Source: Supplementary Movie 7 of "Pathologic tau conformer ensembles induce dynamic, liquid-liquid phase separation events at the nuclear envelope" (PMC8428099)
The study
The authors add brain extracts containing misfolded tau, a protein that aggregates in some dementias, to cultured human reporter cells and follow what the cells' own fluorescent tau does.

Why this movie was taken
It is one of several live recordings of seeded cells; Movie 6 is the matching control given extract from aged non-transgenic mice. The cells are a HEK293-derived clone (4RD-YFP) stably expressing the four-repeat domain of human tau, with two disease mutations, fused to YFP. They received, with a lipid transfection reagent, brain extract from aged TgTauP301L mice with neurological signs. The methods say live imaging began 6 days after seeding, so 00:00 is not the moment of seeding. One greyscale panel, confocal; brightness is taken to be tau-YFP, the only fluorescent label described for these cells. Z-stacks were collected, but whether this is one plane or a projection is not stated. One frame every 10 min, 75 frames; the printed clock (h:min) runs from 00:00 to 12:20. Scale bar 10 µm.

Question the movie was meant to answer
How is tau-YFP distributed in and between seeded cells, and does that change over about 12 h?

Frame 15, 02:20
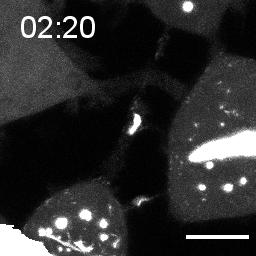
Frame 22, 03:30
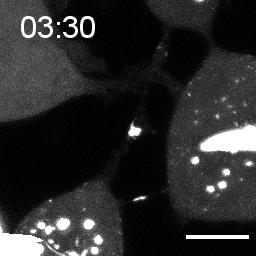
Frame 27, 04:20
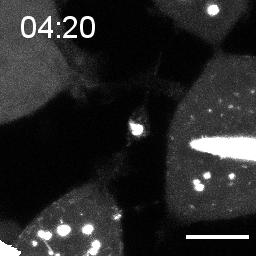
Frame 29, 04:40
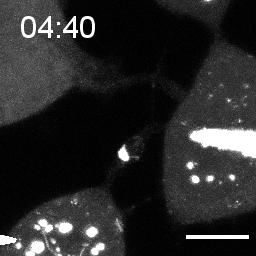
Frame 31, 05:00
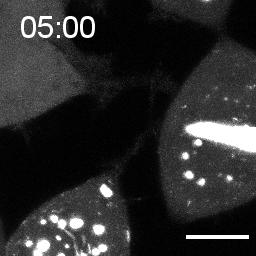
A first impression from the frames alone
A dense tau clump rides the lower-cell end of a tau-filled swelling and enters the lower cell in one fast final step. Seen: from about 03:10 the clump sits at the lower-cell end of a faint tapering swelling. It moves in steps of about 2 µm per 10 min from 04:20, then about 4.5 µm between 04:50 and 05:00, as the lower cell's apex advances and after the link to the upper neighbour has faded. Inference: a leading position fits pulling or shortening from the lower-cell side, and loss of the far attachment could release tension and allow recoil. Tau fibrils are known to travel in tunnelling nanotubes, but the donor here is unresolved, so this could be transfer or the lower cell recovering its own tau.

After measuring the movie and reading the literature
Tau clump slips into cell along surviving thread
A bright tau clump in a bulge on a thin process crept toward a cell and went in with one larger final step while much of the process behind it stayed visible, so it looks more like a bulge merging with the cell than a snapped thread springing back, though what moved it was not tested.

Not testable here: what moved the clump. There is no membrane label, z-stack, faster sampling or perturbation, so mechanism is inference.

Seen in one event: a tau-YFP clump in a faint bulge on a thin process moves about 2 µm per 10 min in frames 28-30, then 4.6 µm between 04:50 and 05:00, and this is not drift. It goes from 3.4 µm outside the lower cell's outline to 2.2 µm inside and stays in. Its leading position is real but small (0.4-1.0 µm), and absent at frame 20. "Fast" is relative: 0.46 µm/min is below the published mean for tau fibrils in nanotubes, 2.83 µm/min.

The recoil idea is not supported, though not excluded. In its favour, the stretch above the bridging cell fades at frames 29-30, and the remaining path shortens from 17.7 to 14.5 µm at entry, which may also reflect bulge and cell front merging. Against it, the stretch below the bridge stays above background, a path from it to the cell is detectable in frames 27-38, and its bend stays put while the clump moves. The 2 µm steps also began before the fade.

Other movies are mixed. Counting the main event, 2 of 3 bulges make a larger last step and 2 of 3 leave the process visible. Movies 4/5 match: 7-14 px steps, then 24 px at entry (about 3.9 µm in 5 min), thread contrast unchanged. There the clump trails, so leading is seen in 1 of 2. Movie 9 goes the other way: a bulge approaches evenly, its process detaches at about frame 38, and the remainder is nearly gone by frame 42. Process retraction therefore does occur in this culture, but it looks different from the main event. Control Movie 6 has no inclusions in frames viewed.

The best account, about 60%, is a bulge travelling along a nanotube-like process and merging with the cell. The nearest paper opened describes this sequence for gondolas on lipid tubes. Motors may contribute. Donor identity is unresolved.

The source paper arrows this very clump at 04:50 and 05:00 as nanotube transfer and shows the matching event in Fig. 1b; Supplementary Fig. 2 does not show transfer. The passages read give no step sizes and do not discuss recoil. What remains is a small kinetic detail of a reported event, limited by 10-min sampling, saturation and an unstated z-plane.

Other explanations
(1) Recoil after loss of the far attachment (first reader): about 15%. For: upper stretch fades in 29-30; path shortens about 3 µm at entry, which could also be the bulge and cell front merging; Movie 9 shows that entry with detachment does occur in this culture. Against: the stretch below the bridge and its bend remain; the 2 µm steps began at frame 28, before the fade. In Movie 9, where detachment is plain (about frame 38), the process goes from at least 12 µm (window limit) at frame 39 to 6.9, 4.2 and 2.2 µm at 40-42; its bulge was already approaching from frame 35, before detachment.
(2) Motor-driven transport (actin/myosin or dynein): about 20%, and can combine with the best explanation. Published tau fibrils in nanotubes average 2.83 µm/min, so a net 0.46 µm/min is not fast. No cytoskeletal label.
(3) The lower cell's front advances or it retrieves its own protrusion: about 5%. Outline advance is at most 1.8 µm of 5.5 µm relative motion. Donor identity is unresolved.
(4) Drift or z overlap: drift excluded as the cause. Lying above or below the cell is not excluded in one plane, but the clump stays inside the outline through frame 36 and the authors arrow it inside at 06:40.

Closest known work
Nearest: PMC6627088 (opened, passages), a review showing a gondola travelling along a thin tube and, in the final stage, fusing with the membrane of a lipid vesicle; gondolas also on nanotubes of human urothelial cells. Same sequence; differs in having no tau clump.
PMC8428099 (source; opened): same event and frames, called nanotube transfer; no kinetics.
PMC5096005 (opened, passages): tau fibrils move in nanotubes at 2.83 ± 1.99 µm/min, n = 17; exogenous labelled fibrils in CAD cells, not reporter inclusions.
PMC7721367 (opened, passages): RD-YFP tau aggregates inside nanotubes, contact-dependent transfer; no entry kinetics in passages read.
PMC6334941 (opened, passages): theory of a large body sliding in a membrane tube that bulges around it; no cells.
PMC13410376 (opened, passages): organelle-carrying gondolas in amoebae.
PMC7018976 (title and abstract opening only).
Left as new: only the position and step sizes of one tau clump in its bulge.

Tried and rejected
Corrections to my first report: I had written that Movie 9 has no such bulge; it does. I had written that a second small inclusion enters the lower cell; it is seen moving about 21 px (3.4 µm) between frames 22 and 23 and then sitting at the cell's edge, with thread still seen in 24-30, so entry is not shown.
Whole-region registration locked on to the clump and was not used. A first thread-contrast window overlapped the clump and had a contaminated control; replaced. A first path trace locked on to the right-hand cell; replaced by a masked path, whose start point near that cell's edge in frames 34, 35 and 37 makes those lengths less reliable. A least-cost path always finds a route, so it supports continuity only together with the images. Movie 5 tracking is unreliable after about frame 26. Micron values for Movies 4/5 are approximate: the bar was read incompletely.

